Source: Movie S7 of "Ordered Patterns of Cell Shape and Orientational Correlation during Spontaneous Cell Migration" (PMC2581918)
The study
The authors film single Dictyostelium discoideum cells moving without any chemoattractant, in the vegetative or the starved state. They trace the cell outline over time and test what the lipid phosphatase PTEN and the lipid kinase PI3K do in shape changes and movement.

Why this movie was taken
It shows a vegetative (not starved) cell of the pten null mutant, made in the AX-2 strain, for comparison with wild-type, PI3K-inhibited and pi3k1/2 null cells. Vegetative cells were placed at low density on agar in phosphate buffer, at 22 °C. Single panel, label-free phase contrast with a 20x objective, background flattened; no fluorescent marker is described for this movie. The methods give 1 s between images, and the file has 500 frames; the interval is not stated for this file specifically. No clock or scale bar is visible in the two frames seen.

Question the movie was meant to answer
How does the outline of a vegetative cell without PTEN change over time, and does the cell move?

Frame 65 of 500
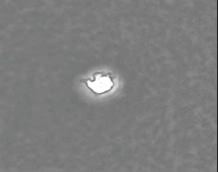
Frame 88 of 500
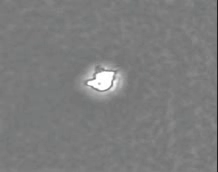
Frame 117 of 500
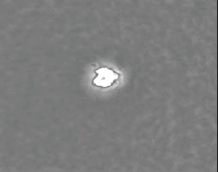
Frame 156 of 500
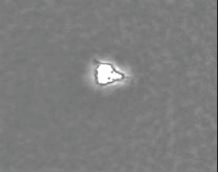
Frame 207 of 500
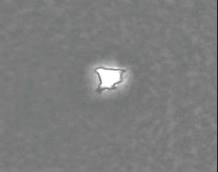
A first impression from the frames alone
A ragged-flank/smooth-flank polarity appears to predict direction and to flip by about 180 degrees instead of turning. Seen: during the first advance (about frames 58-117) and the second (about 243-343), one long flank is mostly ragged or notched and the opposite one mostly smooth and convex, and the body creeps toward the ragged side. In the last reversal the arrangement is inverted: by frames 428-442 the former leading flank is smooth and convex, points stand on the former rear flank, and the body moves that way. Around frames 200-214 the former leading border is also smooth while the opposite side is ragged, during the first reversal. Inference: the cell may have a broad front and back that its changing pointed projections hide, and it may reverse by exchanging the two. If so, loss of PTEN need not abolish polarity, but may make it weak and reversible. The notes treat the projections as competitors and do not test border texture as the polarity signal.

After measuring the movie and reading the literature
Ragged cell edge loosely tracks its direction
In one amoeba lacking PTEN, the jagged side of the outline tended to lie on the side the body was creeping toward, but it did not forecast direction and did not switch cleanly at all three reversals; it may simply mark where the cell is pushing out protrusions.

What cannot be decided here: this is one cell, the only untreated vegetative PTEN-null movie, with no actin, PIP3 or myosin marker. Cause and any role of PTEN are untested, and the test for prediction came out against the claim.

Movie S7 shows the cell creeping up the frame, back, up again and back. The first reader proposed that one flank is ragged and the other smooth, that the cell moves toward the ragged side, and that the two exchange places at reversals.

The asymmetry is measurable. Curvature variance in the upper half exceeded the lower 2.5-fold during the first advance and 2.1-fold during the second, and fell to 0.28 in frames 428-442, when the cell moved down. The roughness vector agreed with velocity (r 0.42, phase-randomised p 0.001-0.01) at several thresholds and smoothings, less strongly with a halo-inclusive centroid. A synthetic rough front scored 0.97 and a fixed rough side 0.02. But the link is almost all vertical (x 0.14-0.21), and by up/down halves only 7 of 11 windows agreed.

Two stronger claims fail. Correlation peaks around zero lag, and adding roughness to current velocity worsened held-out forecasts. The rough side swung abruptly, ahead of velocity, at 2 of 3 reversals; at the third it turned steadily over about 40 frames and lagged by 28. Frames 200-214, cited as an early inversion, are not inverted in curvature (1.15), and in 215-238 the rough side faced backward.

Of 5 other movies, none was significant by curvature and one, the nearly stationary starved PTEN-null S8, by the residual measure. Contrast differs, so these negatives are weak.

The likeliest reading is local protrusion. Rough boundary moved outward in 62% of cases against 32% for smooth, a partly circular test, and the rear was the quietest sector (0.12). Against it, plain protrusion vectors track velocity poorly (0.15). Chance over about four slow runs remains a serious rival.

The source paper says a wild-type starved cell is noisier at its leading edge, and Fig. S2 shows a vegetative PTEN-null cell with pseudopods bunched on one side. Its Fig. S3 was not opened. Curvature waves starting at the front, excess lateral pseudopods in ptenA-null cells and a weak front bias in vegetative cells are known. This is a modest further instance, in one cell, of a known relation.

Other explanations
1. Coincidence of few independent events. For: about four slow runs in one cell; only 7 of 11 windows agree by curvature; x correlation 0.14-0.21; not repeated in 4 of 5 other movies. Against: p below 0.05 by phase randomisation in most settings, weaker with the halo-inclusive centroid. About 23%.
2. Weak, reversible broad front/back axis (the reader's reading). For: quiet rear (0.12); abrupt swings at 2 of 3 reversals; frames 215-238, when roughness opposes motion, could be an early sign of the second advance. Against: third reversal turns gradually and lags 28 frames; no forecast gain; frames 200-214 not inverted by curvature. About 12%. It overlaps with the protrusion reading; the difference is a state that persists and sets direction.
3. Halo, threshold or segmentation artefact. For: a fixed bright crescent on the right, fine halo texture biased right (669 v 203-348 in other quadrants), weaker with the halo-inclusive centroid. Against: survives thresholds, changes sign vertically, and a static synthetic rough side gives 0.02-0.15. About 5%.

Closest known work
Nearest: PMC2581918 (source, opened): noisier leading edge in a WT starved cell, zero-lag shape-velocity correlation, and Fig. S2 one-sided pseudopods in a vegetative pten- cell. What is left as new: only the measured, moderate, mostly one-axis association of edge roughness with velocity in 1 vegetative pten- cell, and the mixed behaviour at its 3 reversals.
PMC3305346 (opened, passages): high-curvature regions start at the front and travel back; same boundary-curvature quantity, but polarised starved cells, no PTEN, no reversals in the passages read.
PMC4172592 (opened, passages): ptenA- cells in buffer have half velocity, more turning and four-fold more lateral pseudopods; same mutant gene, aggregation-competent, no border-texture axis.
PMC7877599 (opened, passages): vegetative WT cells place 55% of pseudopods in the front against 86% in starved cells; no pten mutant in the passages read.
PMC2668753, PMC2920832, PMC8666840, PMC9563996: search abstracts only, not opened.

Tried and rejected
Tests the claim needs: (a) roughness-velocity coupling, run, moderate and one-axis; (b) lead, run, came out against; (c) flip rather than rotation, run, 2 of 3; (d) more untreated vegetative pten- cells, cannot be run; (e) PIP3, F-actin and myosin II reporters through a reversal, cannot be run; (f) comparison of reversals with gradual turns, not run, too few events.
Rejected: roughness as a forecast; a universal 180-degree flip. The forecast test has few independent events and no synthetic positive control of its own, so it shows no gain rather than proving none.
Dark-rim measure with a fixed cut at 100 counted nothing because rim pixels are near 117-121; replaced by fine dark halo features, which have a fixed right-hand bias (vector 0.40, p 0.13; x -0.21, y 0.80). First run on other movies used threshold 225 and failed on dim cells; redone per movie. Shape mode and protrusion vector did not explain velocity. S4 was meant as a biological positive control, but its tail dominates the curvature measure, so only the synthetic control validates the metric. Times kept in frames; 1 s per frame is from Methods, not confirmed for this file.

